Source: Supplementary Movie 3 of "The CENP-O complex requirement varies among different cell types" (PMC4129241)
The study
The authors remove CENP-U, a member of the CENP-O complex that sits at kinetochores throughout the cell cycle, from mice and from several cultured cell types, and examine kinetochore make-up, mitosis and growth.

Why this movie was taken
It is one of three live recordings of mouse embryonic stem (ES) cells lacking CENP-U. The cells carry CENP-U flox/- alleles and Mer-Cre-Mer; adding 4-hydroxytamoxifen (OHT) activates Cre and deletes the remaining CENP-U copy. Timing measurements in the paper used cells 4 days after OHT; the day for this movie is not stated separately. Histone H2B-RFP (shown in grey) marks nuclei and chromosomes. Single panel, confocal time-lapse at 60x, 38 °C; z-sections 0.3 µm apart, images every 5 min. The last frame is stamped 08:40 (probably h:min); the first has no stamp. The scale bar is unlabelled, probably 10 µm as in the matching figure.

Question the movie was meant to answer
How do the chromosomes and nuclei of CENP-U-deficient ES cells behave over several hours?

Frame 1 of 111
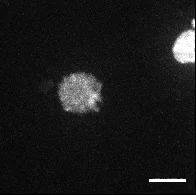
Kinetochores are the protein assemblies on each centromere that couple chromosomes to spindle microtubules. Attached chromosomes normally congress to the cell equator, and the spindle checkpoint holds off anaphase until every kinetochore is attached; the sisters then part and two nuclei re-form. CENP-U belongs to the CENP-O complex, part of the inner kinetochore layer, which in other work helps make attachments robust and helps cells recover from spindle damage. Here Cre should have deleted the last CENP-U copy, so the movie asks whether an ES cell can still align and segregate its chromosomes, and what nuclei result. H2B-RFP reports chromatin only; spindle, kinetochores and cell membrane are unseen.

The central cell holds its chromatin in one mass about 12 µm across, if the bar is 10 µm, with no separated sister sets. Much of it is evenly grainy, but one side has a denser patch beside a notch and the margin is ragged. That could be chromatin condensing at mitotic entry, early prometaphase, or an irregular interphase nucleus; one time point cannot decide. The neighbour's chromatin is saturated, from either higher H2B-RFP expression or compaction, and a small chromatin body beside it could be a micronucleus, a fragment or part of another cell.

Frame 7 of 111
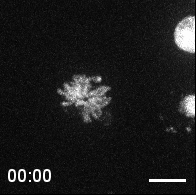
The central cell has entered mitosis: its chromatin has condensed into separate chromosomes, and the nuclear envelope has probably broken down. For about 20 minutes the chromatin stayed a single grainy mass while it compacted, brightening and shrinking from about 11-12 to 9 µm. Its outline then roughened, and within the last 5 minutes individual arms resolved and splayed into a rosette about 14 µm across, wider than the earlier nucleus. That makes the frame 1 nucleus late G2 or early prophase rather than already in prometaphase.

The rosette fits early prometaphase. Mouse chromosomes are telocentric, so spindle capture tends to hold centromeres inward while polar ejection forces push arms outward; that arrangement is inferred here. Starting without CENP-U does not visibly block mitotic entry, and the lack of a plate is normal this early. The clock starts here, presumably at the authors' mitotic zero.

A dim chromatin body 3-4 µm wide keeps close to this cell, beside the nucleus at the start and beside the rosette now. It has not brightened while the chromosomes condensed, so attached or engulfed debris is likelier than a stray chromosome; a poorly condensing micronucleus is possible.

The neighbour's nucleus stays round and smooth, so its brightness probably reflects higher H2B-RFP expression.

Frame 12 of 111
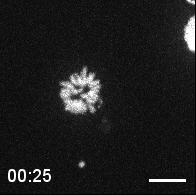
The chromosomes have gathered into a ring, so kinetochores without CENP-U probably still engage spindle microtubules well enough to organize them. Over 25 minutes the loose rosette became more even and slightly narrower, its long axis going from about 13.5 to 12 µm, and its arms became shorter, thicker and brighter as condensation continued. From about 00:10 to 00:15 a hollow opened at the centre, with arms radiating outward. This fits a prometaphase ring or forming plate seen along the spindle axis, with microtubules filling the gap, centromeres inward and arms pushed out. A monopolar spindle could look similar, and H2B-RFP alone cannot separate the two.

Congression is probably not finished. At 00:20 one chromosome, about 3 µm long, lay apart, just outside the ring; by 00:25 it was no longer separate and an arm projected from that side, so it may have rejoined, or left the imaged depth. Chromatin also crosses the hollow. The sisters have not parted, consistent with an unsatisfied checkpoint, but 25 minutes alone does not show a delay.

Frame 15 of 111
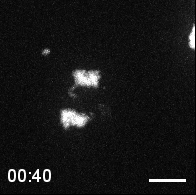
The cell has satisfied or overridden its checkpoint and entered anaphase, so kinetochores without CENP-U can still segregate most sister chromatids. By 00:30 the chromosomes formed a bar about 13 µm long, a metaphase plate seen edge-on, which makes the earlier ring most likely a plate seen end-on as the spindle turned. One small chromatin piece lay off the plate, and at 00:35 a strand projected there. The mass had also thickened, from tilting or the start of separation. Five minutes later two compact sets stand about 11 µm apart, showing that the spindle is bipolar, not monopolar. Separase has presumably cut cohesin, and microtubules are pulling the sisters apart.

Segregation is probably not entirely clean. A faint hooked strand trails from one set into the gap, without visibly reaching the other: a long arm or lagging chromatid, perhaps from a weak or merotelic attachment. Whether it is the off-plate chromatin is unclear. The off-plate piece lay next to the dim body that has accompanied the cell since before mitosis and still lies by the spindle, so it could be part of that body instead. Anaphase by about 40 minutes argues against a long arrest here.

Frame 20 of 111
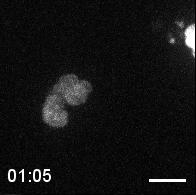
The cell is leaving mitosis, so without CENP-U its two chromosome sets have gone on to form interphase-like nuclei. Within 5 to 10 minutes of the anaphase view, the compact sets lost their arms and became wider, smoother and much dimmer. This fits falling Cdk1 activity, decondensation that dilutes H2B per area, and nuclear envelope reassembly (itself unseen), though shifts in depth also dim some views, especially of one set at 00:45.

By 01:05 the daughter nuclei are clefted or kidney-shaped and touch or overlap, their centres about 8 µm apart rather than 11. Tilting of the pair, or relaxation after spindle disassembly, could explain this; failed cytokinesis is possible but untestable without a membrane marker. The lobes may simply record the curved anaphase sets.

The trailing strand is no longer distinct and no separate micronucleus is evident, so it was probably absorbed into a nucleus. A thin bridge could be hidden where the nuclei overlap.

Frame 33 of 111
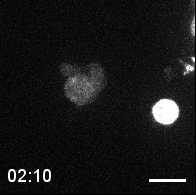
The daughters have stayed in interphase for about an hour, with no sign of chromosomes recondensing. One nucleus has rounded to about 7.5 µm with fine, even chromatin, as expected once an intact lamina and nuclear import inflate a new nucleus. The other is often dimmer, elongated and lobed, from lying deeper or from a real shape defect. Lobing this long after anaphase makes a mere record of the curved chromosome sets less likely. At 02:10 two dim lobes emerge from behind the round nucleus: probably one bent nucleus, though the smaller could be a separate micronucleus.

The pair swings through several orientations. At 01:35 the main masses stood about 11 µm apart, joined by a narrow neck of dimmer chromatin, and a shorter neck showed at 01:55. A chromatin bridge left by the trailing anaphase strand would look like this, as would a tapering end of the bent nucleus pointing at its sister. Daughters held by adhesion or a midbody could tumble together, as could two nuclei in one cytoplasm, so cytokinesis remains unresolved.

A smooth, saturated body about 7 µm wide drifts in quickly, and irregular fragments persist by the bright neighbour. A detached, pyknotic cell and apoptotic debris would fit, but high H2B-RFP expression could also explain the brightness, and neither shows that CENP-U loss caused death.

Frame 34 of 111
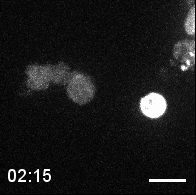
The daughters remain in interphase, and the pair has opened out, giving a clear view of how their chromatin is divided. Within 5 minutes the dim chromatin went from lying mostly behind the round nucleus to trailing beside it as two lobes, about 7 and 5 µm wide, joined at a waist. Such a fast rearrangement, without condensation, suggests that the cells rolled or shifted rather than that chromatin moved within them. Because the swing is large, which lobe is which cannot be followed.

The two lobes together carry about as much H2B-RFP as the round nucleus, so they probably make up the whole of one daughter's genome, and grossly unequal segregation is unlikely. The continuous waist favours one bilobed nucleus, although two overlapping nuclei, or a small nucleus formed from missegregated chromosomes, would look similar. The smaller lobe also touches the round nucleus, so a chromatin link between daughters and shared cytoplasm both remain possible.

The saturated sphere drifts about 3.5 µm without changing size, as a loose cell would. Another grainy nucleus appears among the bright fragments, which may be apoptotic debris lying on that cell or engulfed by it.

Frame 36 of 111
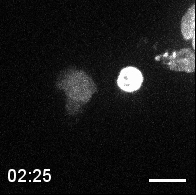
The daughters remain in interphase, and their chromatin shows no sign of recondensing or breaking up. At 02:20 the dim nucleus looked less like two lobes and more like one irregular body, drawn to a taper that met its rounder sister. This strengthens the bent-nucleus reading over a separate micronucleus. The taper could be a nuclear protrusion or a residual chromatin bridge from the trailing anaphase strand, but overlap would look the same.

Five minutes later the pair had swung together into one blurred mass about 11 µm across, with a dim lobe projecting from it. Such speed points to rolling cells that stack one nucleus over the other, not nuclear fusion. Staying together through this tumbling still fits either adhesion or shared cytoplasm.

The saturated sphere travels about 8 µm in the last interval with its size unchanged, further supporting a loose, probably dead cell. The bright fragments project beyond the neighbouring grainy nucleus yet stay with it, so they probably lie in that cell's cytoplasm or on its surface.

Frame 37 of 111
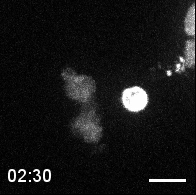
The daughters are still in interphase, and their chromatin has swung apart into two main masses about 10.5 µm apart, much as at 01:35. This confirms that the nuclei were stacked five minutes ago and had not fused, and the two carry similar total H2B-RFP. Without condensation, the speed again points to cells rolling or shifting.

Neither nucleus is smoothly round in this view. One carries a bud about 3.5 µm wide, which could be a nuclear bleb, a micronucleus pressed against it, or a lobe seen at a new angle. The other sends a dim taper toward its sister, filling most of the gap. With the neck seen at 01:35, that keeps a chromatin bridge left by the trailing anaphase strand in play, although out-of-focus nucleus would look similar and no thin taut thread is resolved. A persistent bridge would also explain why the pair stays together.

The neighbour's bright fragments now lie beside its nucleus rather than over it, so they are outside that nucleus. The saturated sphere drifts another 5.5 µm, unchanged in size.

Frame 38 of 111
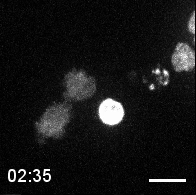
The daughters remain in interphase, and a new view now shows their chromatin as two comparably large nuclei, about 8 and 9-10 µm across. One nucleus stays nearly in place while its sister swings about 9 µm around it, and their centres are now nearly 12 µm apart. The broad taper is gone, leaving only faint signal where they almost touch. That weakens the bridge idea and suggests that much of the taper was nucleus seen obliquely, though a thin bridge could remain. The pair still moves as a unit, so adhesion or shared cytoplasm is still possible.

The bud on the stationary nucleus has shrunk to a slight corner, which favours a lobe seen at a changing angle over a separate micronucleus. A faint patch persists at the far end of the other nucleus, probably a bleb or small micronucleus.

The neighbour's fragments now form a ring of clumps about 7 µm wide, clear of its nucleus, probably one apoptotic, broken-up nucleus. The saturated sphere drifts about 7 µm, barely changing size.

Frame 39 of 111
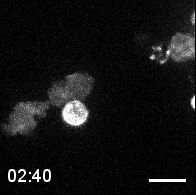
The daughters are still in interphase with diffuse chromatin, but the pair has opened out and shows at least three masses. Next to the round nucleus, about 7.5 µm across, a lobe about 6 µm wide now overlaps it. The sister lies farther off, about 17 µm from the round nucleus, and sends a blunt arm toward that lobe. My frame 38 reading of two comparably large nuclei was therefore too simple: stacking probably hid this lobe. The three masses together carry little more H2B-RFP than the two did five minutes ago, so the lobe is unlikely to be another cell's nucleus. The far mass alone holds roughly half of the total, which hints that the lobe belongs with the round nucleus, as part of a bilobed nucleus or as a small nucleus formed from missegregated chromosomes; glare from the bright sphere makes this approximate. The arm nearly meets the lobe, so a chromatin link remains possible, but no thin thread is resolved. The wider spacing favours two adherent cells over one, without proving cytokinesis.

The sphere drifts nearly 10 µm to touch the lobed chromatin in projection. No longer saturated, it shows mottled chromatin at the same size, weakening the uniformly pyknotic reading; a viable, high-expressing nucleus is possible. The apoptotic-looking fragments again abut the neighbour's nucleus.

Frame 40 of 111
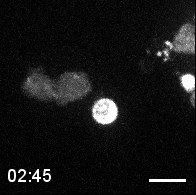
The daughters remain in interphase and their cells have swung back together. The main masses, about 17 µm apart five minutes ago, now have centres about 9.5 µm apart and meet along a broad waist. Their chromatin stays dim and diffuse, so this is again probably cells rolling or shifting rather than nuclei changing state or fusing.

The third lobe is no longer distinct. The mass in the round nucleus's place is now broader, about 10 µm across, with a small bump on its lower margin, so the lobe may lie stacked against it. Alternatively, the lobe is now the left-hand mass and the distant sister is hidden or out of depth. Its origin, bilobed nucleus or separate small nucleus, stays open, and the overlap hides any bridge.

The bright sphere has moved about 8 µm away, so its contact was only passing. Mostly saturated again, with a mottled patch and unchanged size, it still fits a loose cell, alive or dead. The fragments stay beside the neighbour's nucleus as that nucleus shifts, supporting attachment to or uptake by that cell.

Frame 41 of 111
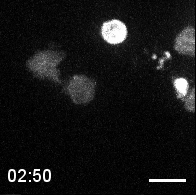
The daughters remain in interphase and have separated again, showing one round nucleus about 7.5 µm across and one strongly bent sister, their centres about 11 µm apart. The broad waist of five minutes ago was therefore mostly overlap. The bent nucleus is notched on the side facing its sister, with two arms flanking the notch. No separate third mass is visible, so the extra lobe of frame 39 was either one of these arms or now lies stacked behind one of the nuclei; the views do not decide.

One arm tapers to a point almost touching the round nucleus, with only faint signal between. Such a taper has now pointed at the sister in several views, which keeps a stretched chromatin bridge or tethered nuclear protrusion plausible, but no continuous thread is resolved.

The bright sphere apparently jumped over 20 µm, still mottled and unchanged in size; that suggests passive drift of a loose cell. The fragments have shifted slightly away from the neighbour's nucleus, so they are not fixed to it.

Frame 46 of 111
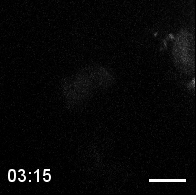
The daughters remain in interphase and their cells keep tumbling as a pair, with no recondensation or chromatin breakup. The bent nucleus swung around its sister until they touched end to end at 03:00, then the two overlapped in an elongated mass and, by 03:10, a compact, lobed one. The final fading is not chromatin loss: the neighbour's nucleus and fragments dim at the same moment, so focus probably shifted.

At 02:55 and 03:00 the bent nucleus again narrowed toward its round sister, reaching it by 03:00. Recurrent contact at this end keeps a bridge or tethered protrusion plausible, but overlap could produce it and no thread is resolved. The round nucleus briefly showed a small bump facing away from its sister, possibly a bleb, micronucleus or part of the bent nucleus showing from behind.

The fragments returned to the neighbour's nucleus with their arrangement largely preserved, so my frame 41 shift does not argue against their being held in or on that cell. The bright sphere drifted out of view.

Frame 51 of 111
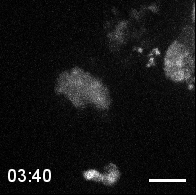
The daughters remain in interphase with their chromatin intact. Their H2B-RFP signal nearly vanished by 03:20, along with the neighbour's, then returned in every nucleus by 03:30, confirming a focus shift rather than chromatin loss.

At 03:30 the pair shows two separate-looking, comparably large nuclei, touching with centres about 9 µm apart. That argues against grossly unequal segregation, though the loss of a few chromosomes would not show. The nuclei stacked within 5 minutes, then spread into a notched mass about 15 µm long, so the cells are still tumbling together. One nucleus had a faint projection pointing away from the contact, possibly a bleb or its out-of-focus part; no bridge is resolved, and cytokinesis remains untested.

A bright two-lobed chromatin body about 10 µm long drifts in. A fragmenting apoptotic nucleus is likely, but a loose cell late in division could look similar. Dim, patchy chromatin beyond the pair may be more debris. The neighbour's fragments stay close to its nucleus while rearranging, suggesting a loose association.

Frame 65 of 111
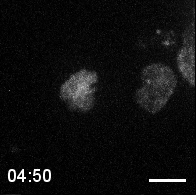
The daughters remain in interphase about four hours after anaphase, with no sign of a second mitosis or of chromatin breakup. Mouse ES cells typically cycle in roughly 11 to 14 hours (PMC6541595), so this is expected. One daughter has changed, though: between 04:00 and 04:05 its peak H2B-RFP signal rose by about a quarter, and it has stayed brighter than its sister and slightly smaller than before, while the neighbour's nucleus did not brighten. That fits partial chromatin compaction in one daughter, though a lasting change in its depth could contribute.

At 04:05 a round nucleus and a two-lobed sister lay about 11 µm apart across a narrow, nearly dark gap. That weakens the persistent-bridge idea, though a thread too thin or out of focus could escape detection. The sister's waist supports a bilobed nucleus, and a faint patch at its far end again could be a bleb or micronucleus. The pair then stacked and is now probably superimposed in one notched mass 10-12 µm across.

A dimmer, larger notched nucleus has joined the scene. It lay apart from the pair at 04:40, so it is probably another cell's nucleus; its roughly 20 µm move in 10 minutes suggests a loosely held cell.

The two-lobed bright body has gone. An intensely bright rod about 5 µm long drifted in at 04:30, crossed the pair at 04:40 and was gone by 04:50, fitting condensed debris rather than a daughter's chromosome.

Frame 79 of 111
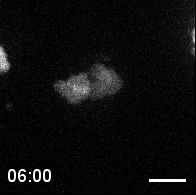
The daughters remain in interphase more than five hours after anaphase, with no second mitosis and no chromatin breakup. One nucleus stays brighter than its sister in every clear view, so the partial compaction seen since 04:05 persists. The pair keeps tumbling as a unit. At 05:20 it was strung out over more than 20 µm, the dimmer sister forming two lobes joined at a narrow waist. At 05:35 a round nucleus about 8-9 µm across met the sister, now a continuous crescent, at one narrow contact. Together these views support a single nucleus bent at a thin waist over two separate ones. The narrow contact could still hide a chromatin link, but no thread is resolved.

The brighter nucleus, smooth at 05:35, showed a small nub at 05:50 and now carries a projection about 3 µm long, facing away from its sister. This could be a bleb or attached micronucleus turned into view, or an arm of the bent nucleus reaching beneath it.

The larger notched nucleus passed close to the pair at 05:15 without joining it and has since left view, confirming that it belongs to another cell. Only the daughters stay together, so something probably holds them: adhesion, a midbody or shared cytoplasm.

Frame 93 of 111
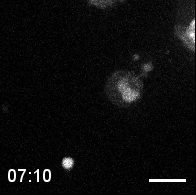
One daughter is probably dying, about 6.5 hours after anaphase. Until 06:55 the pair tumbled in interphase as before. The brighter nucleus showed dimmer lobes beneath it at 06:10, none at 06:25, and a small nub again at 06:30, so an arm of the bent sister and a bleb are both possible. At 07:00 that nucleus showed a dense band beside a dark cleft, perhaps the start of chromatin collapse, while its two-lobed sister met it at a narrow neck.

At 07:05 the chromatin lay about 18 µm away as an intact rounded nucleus and a cluster of unequal round lobes, one of them dense. Their combined H2B-RFP equals that of the pair five minutes earlier, and each holds about half, so these are probably the two daughters, the brighter one fragmenting. This matching is not proof, because the jump is large.

By 07:10 the rounded nucleus is leaving the field. A diffuse disc about 10 µm wide now holds a dense chromatin bar, with small chromatin bodies nearby, and its total matches the cluster. This fits a dying cell with collapsed chromatin and H2B-RFP leaked into its cytoplasm; a metaphase plate would not follow from a lobed, fragmenting nucleus. The two have moved apart, so no chromatin bridge or shared cytoplasm holds them now. The new bright sphere, 3-4 µm wide, is probably apoptotic debris.

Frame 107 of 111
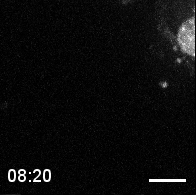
The dying daughter's chromatin breaks up in a way typical of apoptosis. By 07:15 the diffuse disc with its dense bar had given way to smooth, bright balls of unequal size, and by 07:20 they lay scattered over roughly one to two cell widths, the largest about 4 µm. They gathered into a clump by 07:25 to 07:35, then showed two main bodies with dim scraps. Caspase-driven chromatin collapse and DNA cleavage probably underlie this. Unequal balls without paired anaphase sets rule against a metaphase at 07:10.

The cell is probably one daughter, the brighter of the two: its sister's likely nucleus was leaving the field at 07:10 and has not returned. The balls carry more H2B-RFP than the disc did but less than the whole pair, so signal alone does not exclude some chromatin from the other daughter or from drifting debris. Nor can this movie tie death to missegregation or CENP-U loss rather than culture or light stress.

The remains stayed near one place until 08:05, moved about 8 µm by 08:10 and another 12 µm toward the edge of the field by 08:15, and were gone by 08:20. That is drift of a loose corpse, not engulfment by the neighbour, whose nucleus stays intact with small chromatin bodies nearby.

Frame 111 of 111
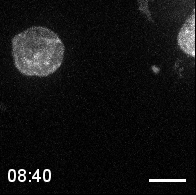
Neither daughter returns. One has probably died; the other probably left the field alive, so its fate is unknown. An intact nucleus that appears at the edge of view by 08:35 travels about 30 µm in the next five minutes, as a drifting loose cell would. At about 14 µm across, against 8-9 µm for the brighter daughter, it is probably a stranger. Its grainy chromatin and smooth rim fit interphase, though extra DNA content or swelling could explain the size.

Beside the neighbour's intact nucleus, a large, dim, curved chromatin mass that had lain there since about 07:35 and faded around 08:20 brightened again at 08:25, then largely left by 08:40. It is probably another cell's bent nucleus moving through the focal plane. Small chromatin bodies rearrange nearby, consistent with loose apoptotic debris.

Overall, this CENP-U-deficient cell built a bipolar spindle and separated its chromosomes within about 40 minutes, with a trailing strand and one misshapen daughter nucleus. One daughter probably died in interphase about 6.5 hours after anaphase; neither the death nor the defects can be tied to CENP-U loss from this movie.

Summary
Kinetochores couple chromosomes to spindle microtubules, and the CENP-O complex, which includes CENP-U, supports attachment and timely congression in other cells (PMC4282051). In this ES cell, presumed to lack CENP-U, the chromatin compacted as one mass for about 20 minutes, then its chromosomes splayed into a rosette at mitotic entry (00:00). They gathered into a ring by 00:25 and a plate by 00:30, with a small chromatin piece off the plate. At 00:40 two sister sets stood about 11 µm apart, so the spindle was bipolar; a faint strand trailed from one set. Chromatin decondensed by 01:05 into two nuclei, one rounding up, the other staying bent or lobed; at 01:35 a narrow chromatin neck linked them. The daughters stayed in interphase until about 07:00, tumbling as a pair, and from 04:05 one was brighter and slightly more compact. At 07:05 the chromatin lay about 18 µm away as an intact nucleus and a fragmenting cluster, with the pair's total H2B-RFP. The intact nucleus left the field, while the cluster collapsed by 07:15 into unequal balls, probably apoptosis of one daughter. The remains drifted out by 08:20, and a large, probably unrelated nucleus occupied the field at the end.

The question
The movie answers this partly. One cell formed a plate, separated its sisters about 40 minutes after mitotic entry and rebuilt two nuclei (frames 7 to 20), so mitosis can be completed after CENP-U deletion, if deletion worked in this cell. The paper's two other recordings, also of CENP-U-deficient cells, reach anaphase at about 35 and 55 minutes, and trailing chromatin is clear in the first of these. Segregation was probably imperfect: chromatin lay off the plate (frame 13, though a dim body that predates mitosis lay beside it), a strand trailed in anaphase (frame 15), and one daughter nucleus stayed misshapen (frames 33, 39 and 71). Total H2B-RFP was split roughly evenly, so any missegregation was small. One daughter probably died, though identity across the jump at frame 92 rests on matching signal. With one division, no control cell and no spindle, kinetochore or membrane marker, the movie cannot attribute these defects, or the death, to CENP-U loss.

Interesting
First, a trailing anaphase strand preceded a persistently bent daughter nucleus. A lagging or merotelically attached chromatid might distort nuclear reassembly. The sequence is clear, but causation is a guess. Centromere and lamin markers, compared across control and OHT-treated divisions, would test it.

Second, the daughters stayed together through hours of tumbling while loose cells and debris drifted past. Adhesion, a midbody, a chromatin bridge or failed cytokinesis could hold them. The neck at 01:35 favours a bridge early on, the gap at 04:05 weakens it, and the probable parting at 07:05 to 07:10 argues against one shared cytoplasm by then. Membrane and midbody markers, with LAP2β or BAF for thin bridges, would decide.

Third, one daughter's chromatin grew brighter about 3.5 hours after anaphase, and the brighter nucleus is probably the one that broke up about 3 hours later. Death in interphase rather than mitotic arrest would fit p53 activation after missegregation, as reported in human cancer cells after CENP-E inhibition with a weakened checkpoint (PMC4506520), but this is a guess. Apoptosis is likely, the cell's identity probable. Caspase and p53 reporters, lineage tracking, CENP-U rescue and Cre/OHT-only controls would test this.

